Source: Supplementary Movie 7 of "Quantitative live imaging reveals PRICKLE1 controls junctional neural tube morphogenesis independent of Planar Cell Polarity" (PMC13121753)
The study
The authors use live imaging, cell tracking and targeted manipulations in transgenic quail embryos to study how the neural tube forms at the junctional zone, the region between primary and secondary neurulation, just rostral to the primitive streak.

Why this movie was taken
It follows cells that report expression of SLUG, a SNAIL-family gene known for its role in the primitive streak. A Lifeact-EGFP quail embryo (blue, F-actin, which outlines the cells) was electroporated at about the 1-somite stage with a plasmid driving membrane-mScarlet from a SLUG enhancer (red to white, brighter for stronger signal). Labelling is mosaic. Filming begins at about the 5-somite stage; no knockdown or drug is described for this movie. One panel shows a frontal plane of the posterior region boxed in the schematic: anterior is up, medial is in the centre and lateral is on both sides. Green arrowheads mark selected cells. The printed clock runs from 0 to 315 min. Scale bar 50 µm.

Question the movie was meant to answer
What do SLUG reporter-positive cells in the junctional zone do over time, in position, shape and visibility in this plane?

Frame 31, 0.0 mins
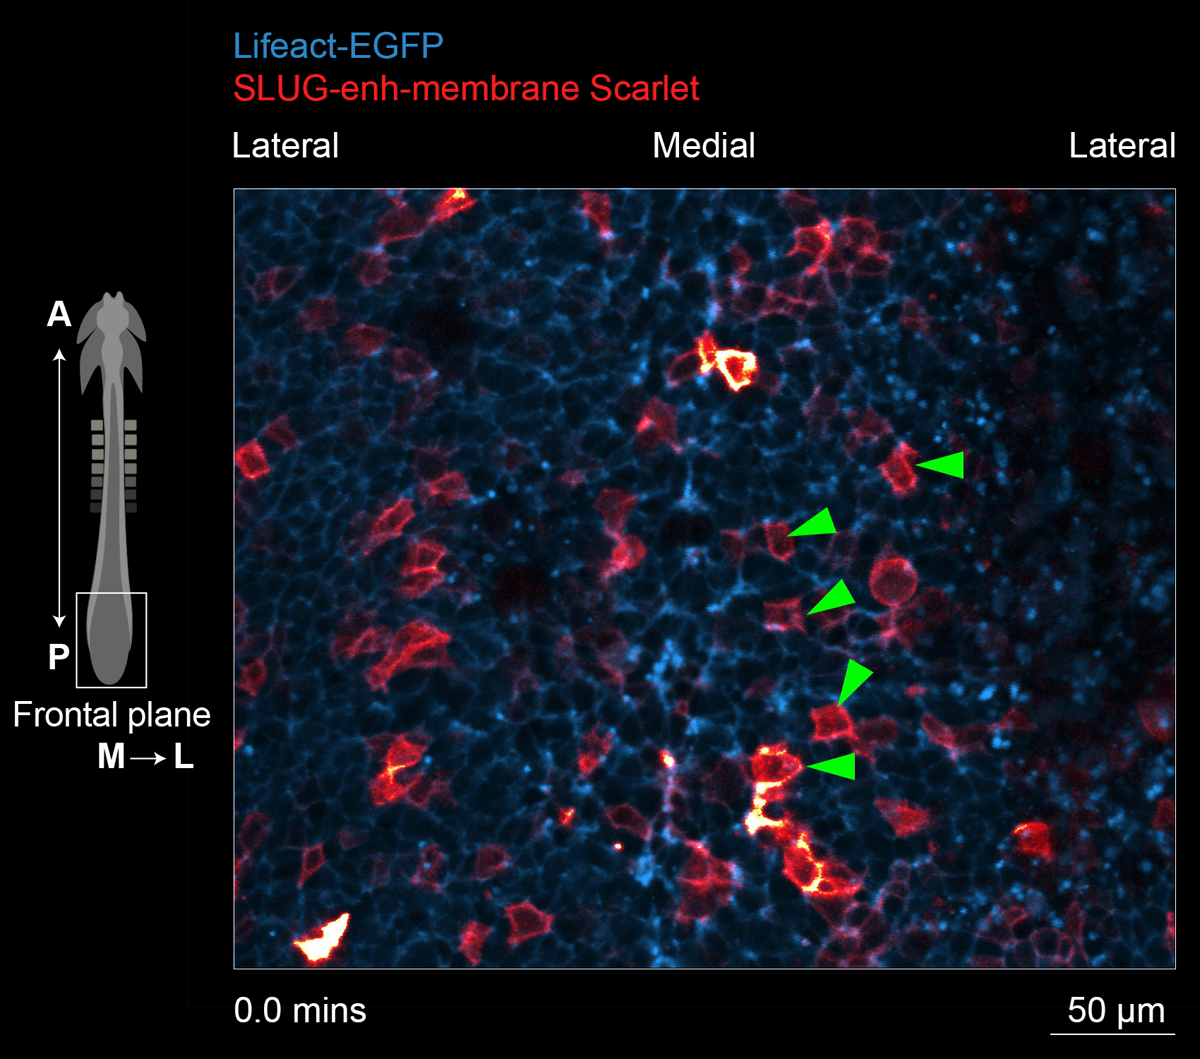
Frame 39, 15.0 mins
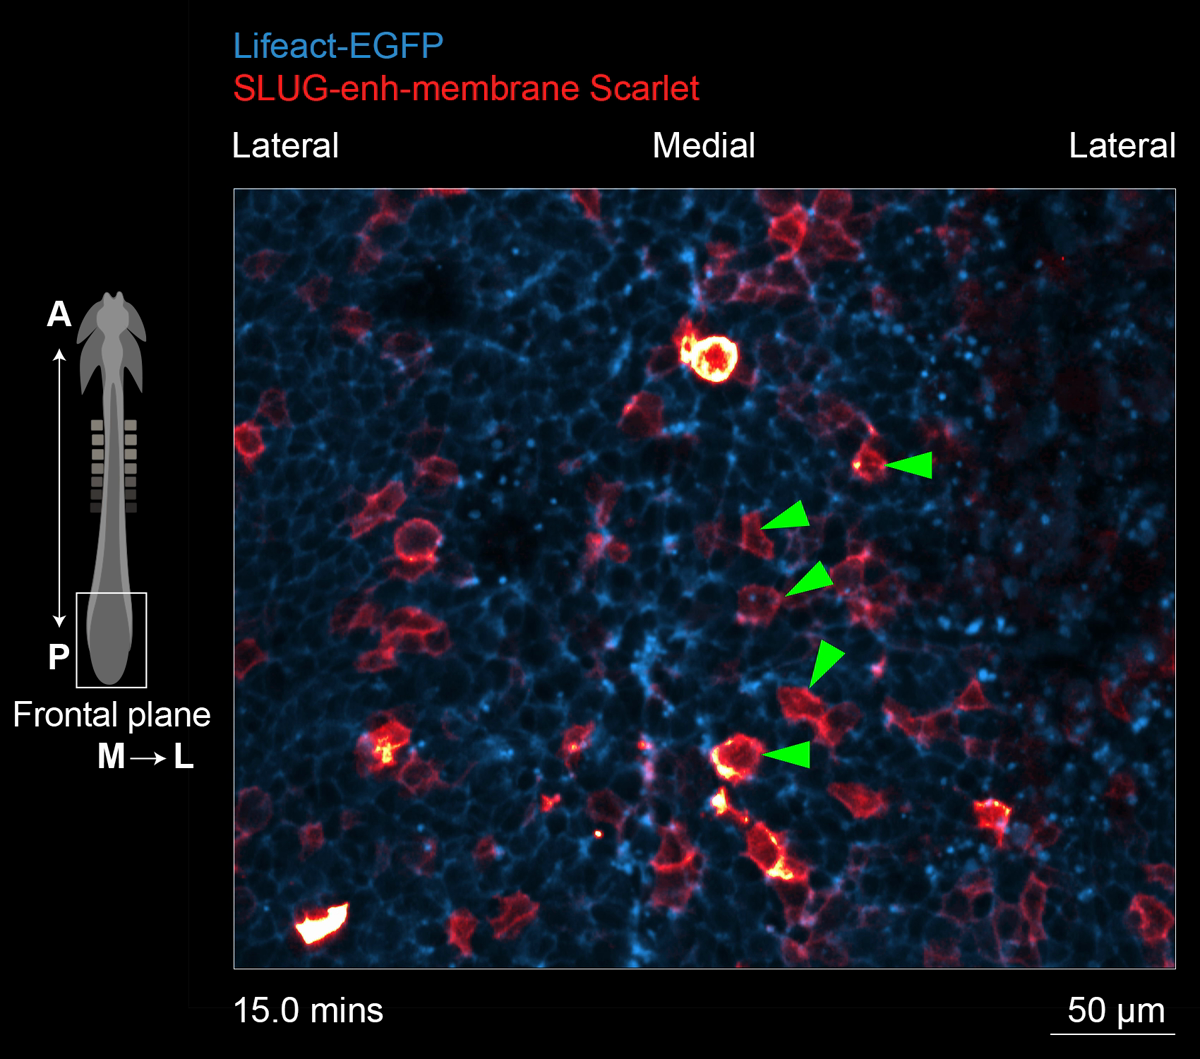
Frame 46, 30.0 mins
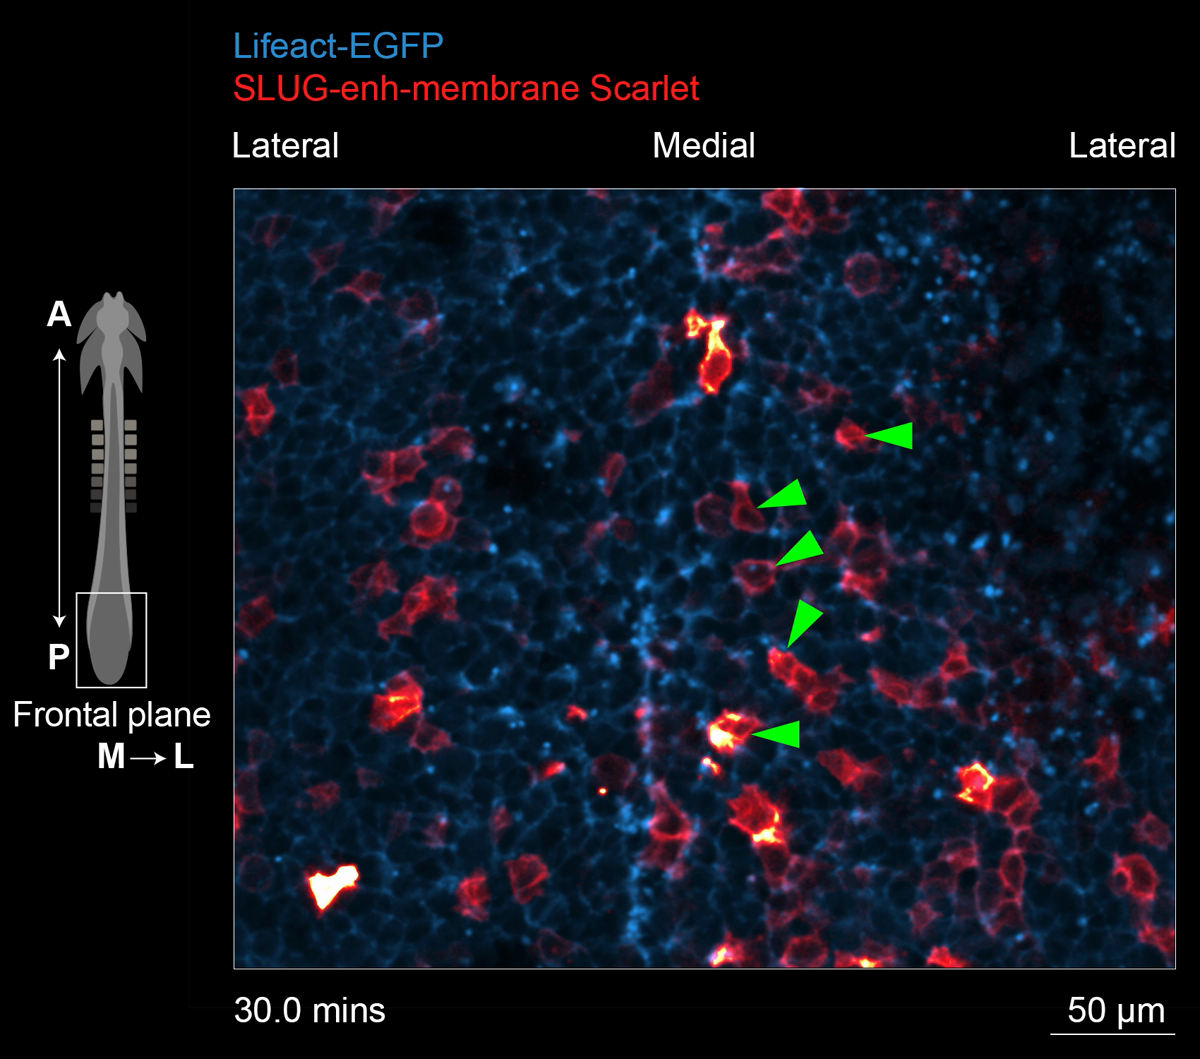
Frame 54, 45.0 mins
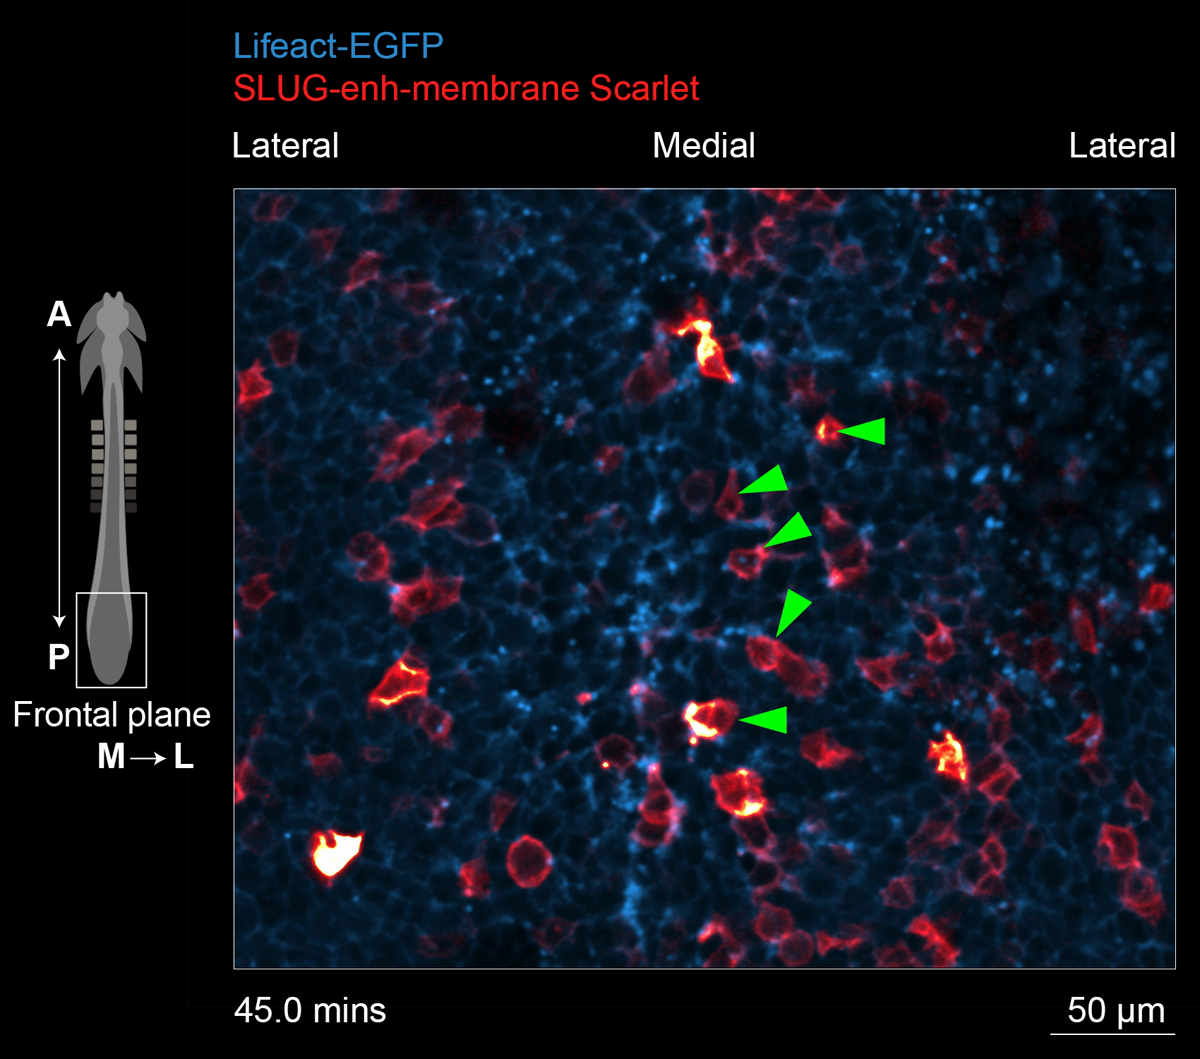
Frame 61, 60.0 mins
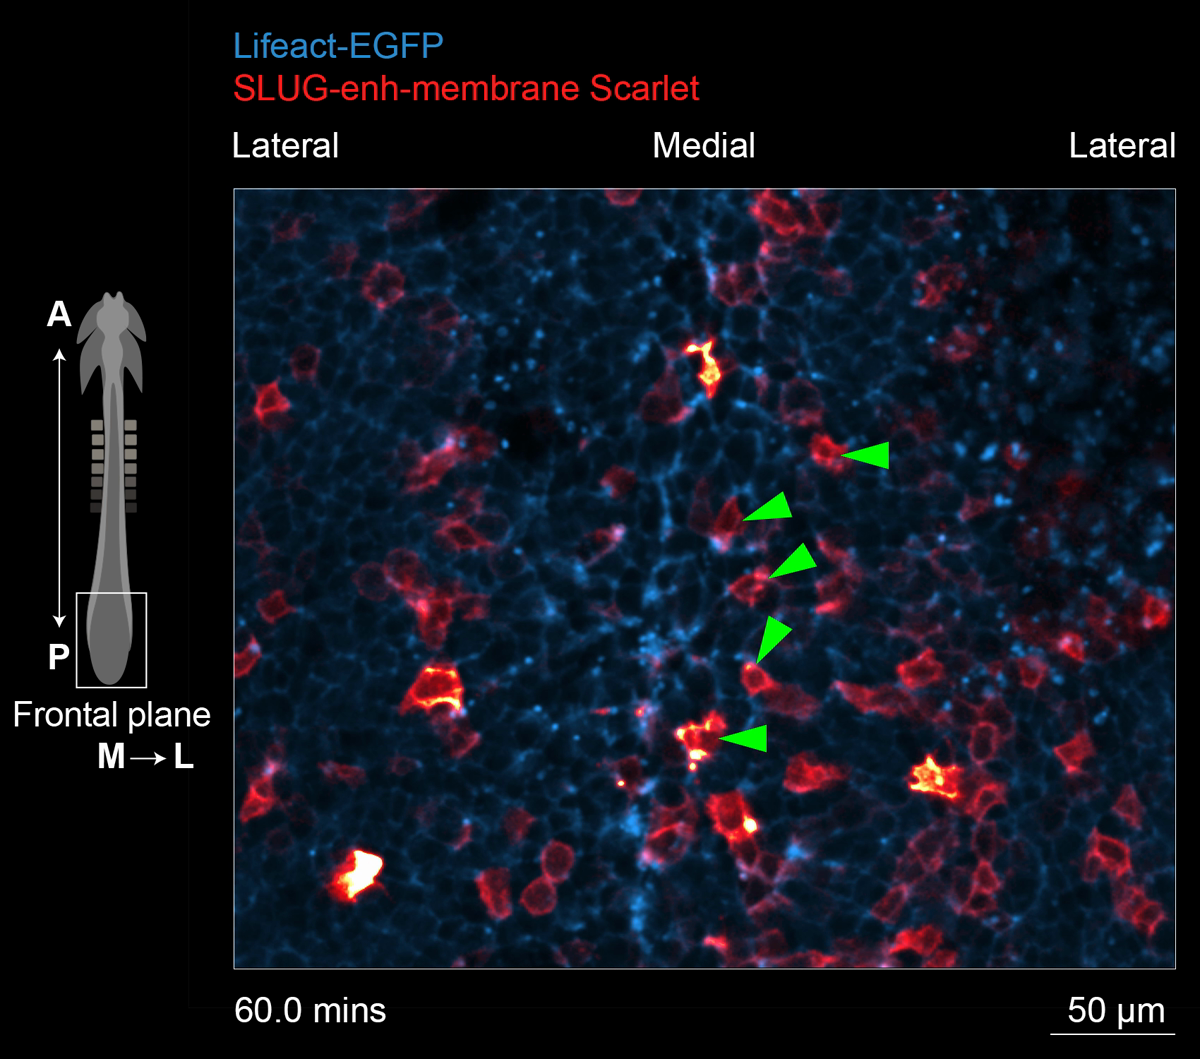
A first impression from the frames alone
The sheet converges without lengthening, and seems to shorten along the head-tail axis while cells are being lost. Seen in frames (rough contact-sheet estimate): the head-tail distance between the bright anterior midline cell and the most posterior marked cell falls by about 15-20% between 0 and 105 min. The first and fourth marked cells also draw closer along this axis by roughly 10-20% by 150 min. Over the same period the marked cells halve, or more than halve, their distance to the midline. Established knowledge: pure convergent extension would lengthen the tissue as it narrows. Inference: area is lost in both axes near the midline, which is a mass-balance argument for ingression or apical constriction that does not depend on watching any one cell vanish. Later (about 225-270 min) the spacing between midline landmarks looks roughly constant, so the shortening may belong to the main phase of loss. The notes measured only mediolateral approach.

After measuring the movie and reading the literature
Closing neural sheet narrows and slightly shortens
In one filmed quail embryo, the sheet that forms the back part of the neural tube narrows strongly and, instead of lengthening, also shrinks about 7-9% from head to tail in under two hours; why it shortens was not tested.

The decisive tests could not be run: there are no z-stacks, and I did not count exits or divisions. So the shortening is seen; its cause is not tested.

A sheet that narrows only by cells sliding between one another should lengthen. This one does not. The bright anterior midline cell and the most posterior marked cell draw closer by 15.6% in 105 min; the first and fourth arrows by 20% in 150 min. These are two cell pairs. Deformation of the whole sheet gives less: within 60 µm of the midline the tissue becomes 0.47 as wide and 0.91 as long by 105 min; further out 0.61-0.75 as wide and 0.93 as long. The head-tail strain is negative in 21 of 21 steps medially, 20 of 21 in the middle and 18 of 21 laterally. A cruder first fit was positive in 2 of 21 steps, at a tissue jump. The reader's idea that shortening ends later fails: it continues at about 1% per 15 min while narrowing slows.

Are cells leaving? Mesh size is no smaller at the end than at the start, though it dips late and the segmentation is rough. Area lost without smaller cells suggests exit, as the paper shows by other means. But head-tail contraction is as strong laterally as medially, which a purely local midline sink does not predict.

Other movies agree in sign. In Movie 8, control tissue shortens to 0.935 in 78 min, negative in 11 of 13 steps; PK1 knockdown gives 1.015, negative in 5 of 13. The difference is only about 1.9 standard errors, from one panel each. Tracks in Movies 2 and 4 show weak contraction in controls, about a third of the main rate in Movie 2, and none in the Movie 4 knockdown. Knockdown also alters convergence, so this does not isolate exit. Tilt remains open: 25 degrees would mimic the first 105 min, about 42 degrees the whole movie.

The source paper titles Movie 1 'converges without extension' and says ingression creates space for lateral cells. Fig. 4, for this experiment, plots only mediolateral position. I found no shortening or area balance in Figs 1 and 4 or Supplementary Figs 1-3; the remaining figures were read only through text or legends. In chick gastrulation, strain maps already separate ingression from rearrangement, and ingression counteracts streak extension. What is left as new is a small measured shortening in this tissue: a modest extension of a stated result.

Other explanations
1. Tilt or curvature foreshortening, 20%. For: the paper describes a curved dorsal surface, and this movie's projection is unknown to me; x0.907 over 105 min needs only about 25 degrees of tilt. Against: a plain optical plane would lose focus across a field over 300 µm long; x0.747 over 315 min would need about 42 degrees; sign repeats in controls. Groove formation could also inflate ML narrowing.
2. Active or passive AP compression by neighbouring tissue, or shrinkage in culture, 20%. For: AP strain is similar in all bands. Against: absent in 2 knockdown recordings, but those are different embryos.
3. Pure convergent extension, under 5%. Predicts AP lengthening; net lengthening is seen in none of the 4 unperturbed or control recordings, though single steps are positive (2 of 13 in S8 control).
4. Apical constriction without exit: mesh size does not fall overall, but that measure is rough.
5. Unrepresentative landmarks: partly true, magnitude doubled, sign unchanged.
6. Drift: uniform shifts cancel in strain.

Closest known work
Nearest opened: PMC13121753 (source) states convergence without extension and ingression making space. What is left as new is a measured slight AP shortening in one embryo, with same-sign controls.
PMC7511600 (chick gastrulation review, opened): isotropic strain rate from velocity fields separates growth and ingression; ingression makes the streak a sink that pulls cells and counteracts its extension. Same principle and measurement; different stage and tissue.
PMC10171865 (mouse streak apical constriction and ingression, opened in passages): no tissue strain balance in passages read.
PMC4029171 (chick ingression) and PMC9340557 (Xenopus neural tube closure): search abstracts only.

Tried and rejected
One-pass patch matching gave large residuals and positive AP strain at 45 and 60 min; replaced by three passes (a check returned nothing). Virtual tissue points at the anterior and fifth cells: 400 to 365 px by 105 min, -9%, not -16%. S4 tracks first read at uneven time steps, redone at clock cadence with the same slopes. Rejected: shortening ends by 225 min. Not run: cell-exit and division counts, 3D correction, S1 junctional length, repeat of the main movie's condition in another embryo.

